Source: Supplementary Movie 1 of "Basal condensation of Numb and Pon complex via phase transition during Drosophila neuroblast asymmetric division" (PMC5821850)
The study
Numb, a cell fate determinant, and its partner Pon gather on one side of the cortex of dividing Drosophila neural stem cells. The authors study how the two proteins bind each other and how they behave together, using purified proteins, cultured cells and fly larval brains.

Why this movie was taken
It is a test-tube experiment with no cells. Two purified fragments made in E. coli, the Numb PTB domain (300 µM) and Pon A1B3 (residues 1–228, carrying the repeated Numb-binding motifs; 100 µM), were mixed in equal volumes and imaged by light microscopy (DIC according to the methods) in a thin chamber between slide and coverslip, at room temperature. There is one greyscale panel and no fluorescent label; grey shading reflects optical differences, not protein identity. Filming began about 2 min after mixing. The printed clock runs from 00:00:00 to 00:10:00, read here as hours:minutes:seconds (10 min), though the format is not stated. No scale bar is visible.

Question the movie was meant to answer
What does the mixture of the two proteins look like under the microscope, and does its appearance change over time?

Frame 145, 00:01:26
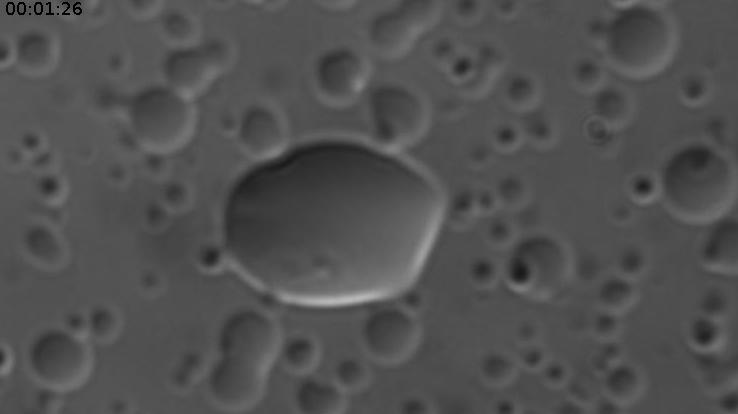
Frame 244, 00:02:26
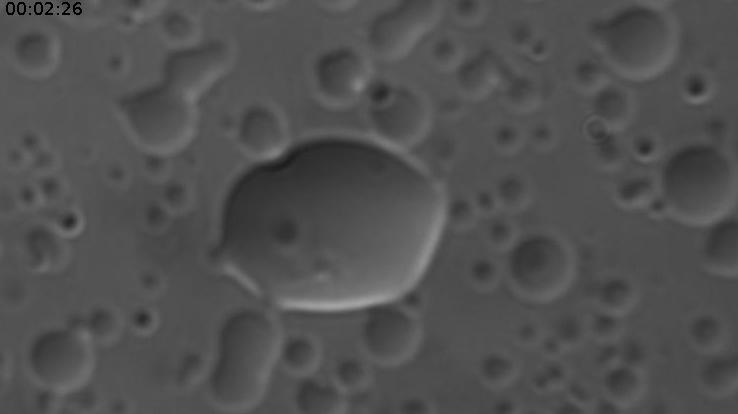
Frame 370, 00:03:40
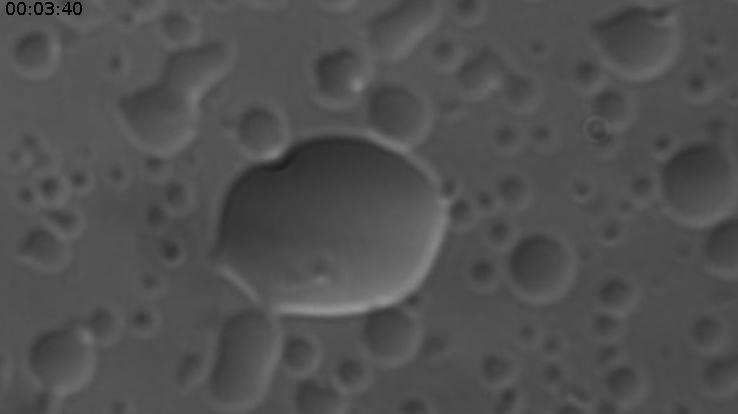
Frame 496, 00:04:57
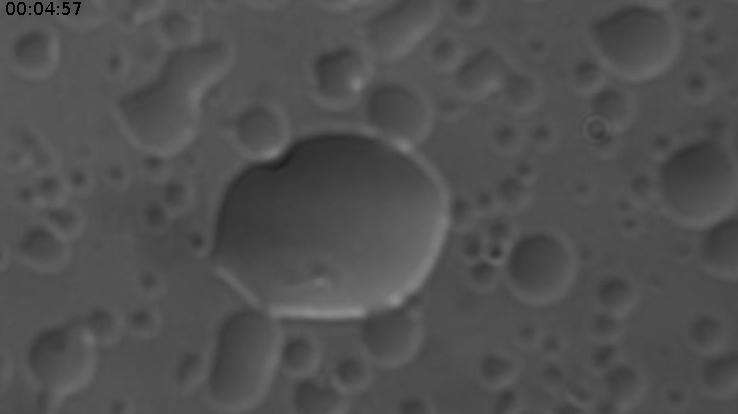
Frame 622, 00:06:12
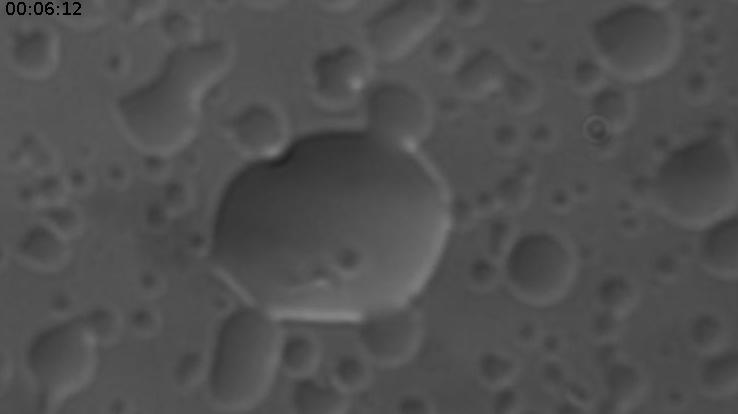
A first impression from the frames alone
Straight facets of the big condensate end at fusion sites, so its corners may record past mergers. Straight edges appear one after another along the big body, and most are bounded by places where a neighbour joined. The slanted lower-left margin straightens between two small droplets whose boundaries open at about 00:01:36-00:01:45, and it stays nearly straight to the end. The lower rim becomes a straight bar between the openings to the capsule and to the lower neighbour, and the upper-right margin straightens beside the upper neighbour's neck. The blunt corner at 00:00:00 also had a pale lobe joined at its lower end. A free liquid edge should have even curvature, so straight and curved stretches side by side suggest that the contact line is held where neighbours landed. This would explain the original cornered shape without a rigid material. The causal link is inference.

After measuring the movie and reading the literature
Merging protein drops leave corners and straight edges
In one filmed Numb/Pon drop, all three named stretches of edge became straight between places where neighbours joined, but only one did so clearly as its neighbours opened and all three kept moving outward, which fits slow merging and spreading on glass better than an edge held in place.

What was not tested comes first. No chance test links corners to droplet positions, fits to an isolated control droplet failed, and there is no z-section or passivated glass. The cause is therefore inferred.

What is seen: on the one large Numb/Pon body, 3 of 3 named stretches of margin became straight. The lower-left margin went from sagitta/chord +0.045 to +0.005 between frames 121 and 181, as the small droplets at its ends opened. The other two fit less neatly. The lower rim lost most of its curvature before the lower neighbour opened, when only its left end had opened. The upper-right margin began to flatten before the upper neighbour's barrier broke, although most of the change came during or after that. Timing is clear in 1 of 3. Two comparison margins also flattened, one by 64%, but 0 of 2 became straight. Part of the effect is thus general flattening of a growing, spreading body.

The proposed reason, a contact line held where neighbours landed, needs narrowing. All three facets moved outward, by 11-16 px over the measured intervals, and the older right-hand edge moved about 21 px. That edge was straight at the start, bulged by frame 421 and flattened again after a small droplet opened beside it. Its upper corner blunted from a radius of 26 to 40 px. It then sharpened, starting before that droplet opened, so mergers alone do not account for it. The facets are not held as wholes; pinning at the junction points remains possible.

Movie 2 gives one clear merger: a tail, then a sharp corner at the fusion site, a flank going from concave to straight, and blunting over eight minutes. My numerical test there failed, so this is visual. Movie 4 shows necks and corners in fluorescence on one body, without a measured facet. Corners at fusion sites repeat in 2 of 4 other movies opened; one was uninformative and one was not viewed.

The best account is slow coalescence of liquid drops wetting glass, with straightness a passing stage. A gel is less likely because necks keep opening and the paper reports fluorescence recovery.

Fig. 4b prints this body with its facets, without comment in the passages read. The nearest paper opened, PMC10586374, reports condensates wetting glass and pinning that affects fusion of sessile drops. What is left as new is a modest case: moving straight edges between fusion sites. It is chiefly a caution that an angular condensate on a slide need not be rigid.

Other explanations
1. Contact line pinned where neighbours landed (first reader's form): 0.15. For: junctions look nearly stationary by eye. Against: 3 of 3 facets move while straight or straightening; the Movie 2 corner blunts. Pinning at the junction points alone is not excluded.
2. General flattening and spreading of the body, with mergers only incidental: 0.15, overlapping with the best explanation. For: left margin fell 64% without fusion; two facets started early. Against: 0 of 2 comparison margins became straight; Movie 2 ties its facet to one merger.
3. Gel or ageing material: 0.05. For: edges last minutes. Against: necks keep opening; the paper's FRAP recovers about 60% in 67 s (Fig. 6b). Slow viscoelasticity was not tested.
4. Focus or optical artefact: 0.02. Contrast falls, but Fig. 4b prints the facets and opposite sides move outward.
5. Patches or scratches on the glass: 0.05 as sole cause; could explain the frame-1 corner, whose history was not filmed.
Values are rough and overlap.

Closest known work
Nearest opened: PMC10586374. Protein condensates partially wet bare glass (about 30 degrees for Laf1-AK-Laf1), and droplet pinning makes surface tension underestimated from fusion of sessile drops. Same: wetting and contact-line effects on condensate fusion. Left as new: straight, moving facets between fusion sites, not described in the passages read.
PMC11145189 (opened): condensates spread on poorly passivated glass; no facets in the passages read.
PMC12636018 (abstract only): particle-filled drops keep non-spherical shapes after partial coalescence.
PMC8924231 (abstract only): ageing against coalescence sets condensate shape.
PMC10673007 (abstract only): review of confined-drop coalescence.

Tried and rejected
The chance test of corners against droplet positions, which the record claim needs, was not run: about six corners on one body in a crowded field. Tests on passivated glass and z-sections cannot be run on this material. Closed polar outline failed in the lower part. The first facet trace saturated and was quantised and was replaced by a check. Isolated-droplet fits missed the target twice, so the needed control, whether undisturbed drops stay round, is only an eye judgement. The lower-neighbour circle fit sat off the visible rim. The Movie 2 numeric chord test failed. The Movie 4 solidity drop at frame 101 is a new neighbour entering the mask.

